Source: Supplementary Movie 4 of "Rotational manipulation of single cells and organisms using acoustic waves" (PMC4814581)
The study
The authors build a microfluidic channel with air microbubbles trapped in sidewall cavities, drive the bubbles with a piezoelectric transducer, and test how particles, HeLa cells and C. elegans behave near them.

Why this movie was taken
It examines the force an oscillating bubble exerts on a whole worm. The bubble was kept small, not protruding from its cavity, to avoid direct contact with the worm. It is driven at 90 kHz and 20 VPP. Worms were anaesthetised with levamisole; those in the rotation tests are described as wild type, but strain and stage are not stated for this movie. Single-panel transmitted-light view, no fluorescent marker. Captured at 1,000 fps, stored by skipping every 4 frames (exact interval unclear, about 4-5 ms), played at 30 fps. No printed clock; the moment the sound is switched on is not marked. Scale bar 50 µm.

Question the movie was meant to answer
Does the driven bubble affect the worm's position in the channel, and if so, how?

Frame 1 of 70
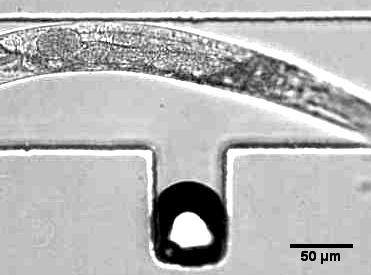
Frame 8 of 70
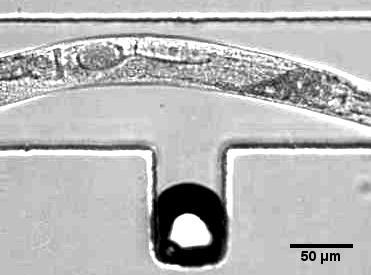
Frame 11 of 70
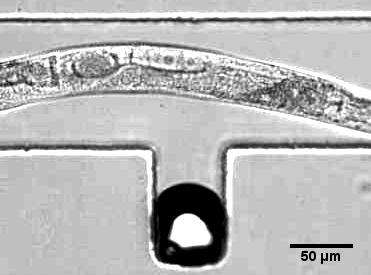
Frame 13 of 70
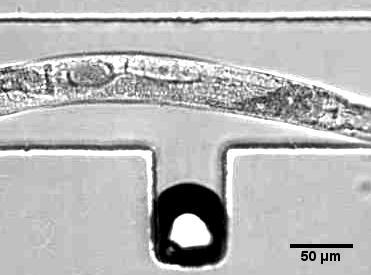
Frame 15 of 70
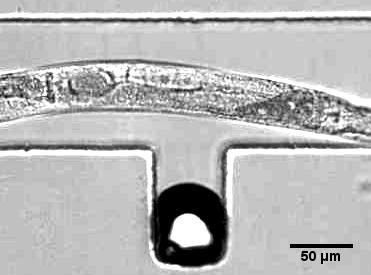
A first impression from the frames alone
The fastest motion is a stop-go slide along the channel while the worm frees itself from the opposite wall. Seen: the oval body barely moves from frame 1 to 2, jumps roughly 20 µm lengthwise by frame 4, nearly pauses to frame 6, then slides on by several µm. During the pause the crest still leaves the opposite wall, so duplicated frames do not explain it. At the stated 4-5 ms interval the jump is about 2 mm/s, faster than any later approach to the bubble. Inference: this looks like stick-slip. The cuticle may be held by wall friction or adhesion, then released by sound, a pressure pulse or stored bending energy. The caption's attraction does not explain a large motion parallel to the wall.

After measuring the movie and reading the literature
Worm jolts lengthwise as the bubble image changes
In the one recording that shows it, an anaesthetised worm shoots about 23 micrometres along the channel just as the bubble's edge shifts and blurs, pauses, slides about 11 more and recoils about 9; sticking to and slipping off the opposite wall does not explain the later part, and what pushes the worm is untested.

This is one event in one worm. The tests that would settle its cause (a trigger mark, tracers, a channel without a bubble) cannot be run on these files, and 0 of 3 other worm movies shows a similar jolt. Those worms were already at their bubbles and the tracker was not validated there, so that absence is weak.

The motion itself is real. Eight of eight patches move together: 3, 16 and 10 px in the first three steps, almost nothing for two, then about 14 px over three. That is 23 um, a pause, then 11 um. Peak speed is 3.15 mm/s at 4 ms per frame; the later approach never exceeds 1.17 mm/s. Streaking in frames 2 and 3, absent in 1 and 4, shows real starting and stopping. Bubble and walls hold still within 0.24 px.

The first reader missed a recoil of 8.7 um in frames 9-13 and a change in the bubble. Between frames 1 and 2 its edge retreats 1.0-1.6 px in ten of ten columns and blurs, and stays so. I infer sound onset. Against this: there is one earlier frame, it is the first of the file, one static edge also changed width slightly in the opposite direction, and the bubble's dark area hardly changes. A pressure step remains possible. The pause, second slide and recoil have no matching bubble change.

Wall stick-slip has the wrong order. The worm is fastest with its crest at or near the opposite wall, slows as the gap opens, and slides again about 10 um clear of it. Release from the wall could contribute to the first slide but does not explain the second, the stop or the recoil. Contacts out of view are not excluded.

The favoured account is a switch-on push on a passive arched body that rebounds (about 55%). The push itself, whether flow, pressure, streaming or stored bending, is untested. A stray flow pulse is the main rival (about 25%). Two facts remain unexplained: the body edge over the cavity first moved 5 px away from the bubble, and the worm changed focus or rolled during frames 4-9.

Figure 5a shows this worm further along at 40 ms but marks only the sideways pull; Supplementary Figure 2 shows a different worm. The text reports along-channel drift after power-off. Two related papers and six searches gave no such jolt.

The practical point is narrow: in this recording, displacement in the first 50 ms or so should not be read as pure attraction.

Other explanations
1) Flow or pressure pulse from tubing or pump, not caused by sound (about 25%). FOR: whole body moves together, reverses, and the paper reports along-channel drift from pressure fluctuations; it could move the meniscus. AGAINST: lasting edge broadening; drift is described as slight and after power-off. No tracers, so not excluded.
2) Stick-slip against the opposite wall (about 10%). FOR: the crest starts within about 2 px of the wall line, so release could be part of the FIRST slide. AGAINST: fast steps 2-3 and 3-4 happen at or within a few px of the wall (cuticle row 22-25, wall row 20); the stop comes as the gap opens (rows 25, 27, 30), and the second slide occurs with a 10-15 px (8-12 um) gap. So at least 1 of 2 slides, the stop and the recoil are not explained by that wall. Floor, ceiling, lower wall and out-of-view contacts are not excluded.
3) Elastic straightening alone (about 6%). FOR: arched body relaxes. AGAINST: in frames 1-4 the arch is largely kept while texture slides through it.
4) Muscle contraction (about 2%): speed and uniform translation argue against.
5) Dropped, repeated or shaken frames (about 2%): argued against by blur, downward motion and registration.

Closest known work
Nearest: PMC4814581 (source; opened in passages). Same event sampled coarsely, attraction reported, pressure-driven drift reported only after power-off. Left as new: the fast axial jolt, pause and recoil at the start, and the meniscus change, in one event.
PMC8110787 (opened in passages): paralysed C. elegans trapped and rotated by driven bubbles; says rotation stops at once at low Reynolds number; no onset jolt or recoil in the passages returned.
PMC8295982 (opened in passages): embedded bubbles attract and rotate particles; worms only as future work.
PMC10724404 (not opened; opening seen): bubble streaming propels microrobots; related mechanism, different object.
Six searches returned no report of axial worm displacement at bubble switch-on; titles and abstracts of open papers only.

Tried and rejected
Automatic outlines failed over walls and low-contrast edges; only cavity-mouth columns were usable. Tracer search gave compression noise and no identified particle, so flow could not be measured. Cuticle-ridge tracking was usable only at x = 120; x = 140 and 160 locked onto internal texture. Tracking along the featureless wall was ill-posed, replaced by registration. One meniscus script crashed and was rerun. Lower-wall position was too noisy. A rough meniscus-width trace in other movies was not used as a sound marker. Bubble dark area and highlight area gave no clear step.

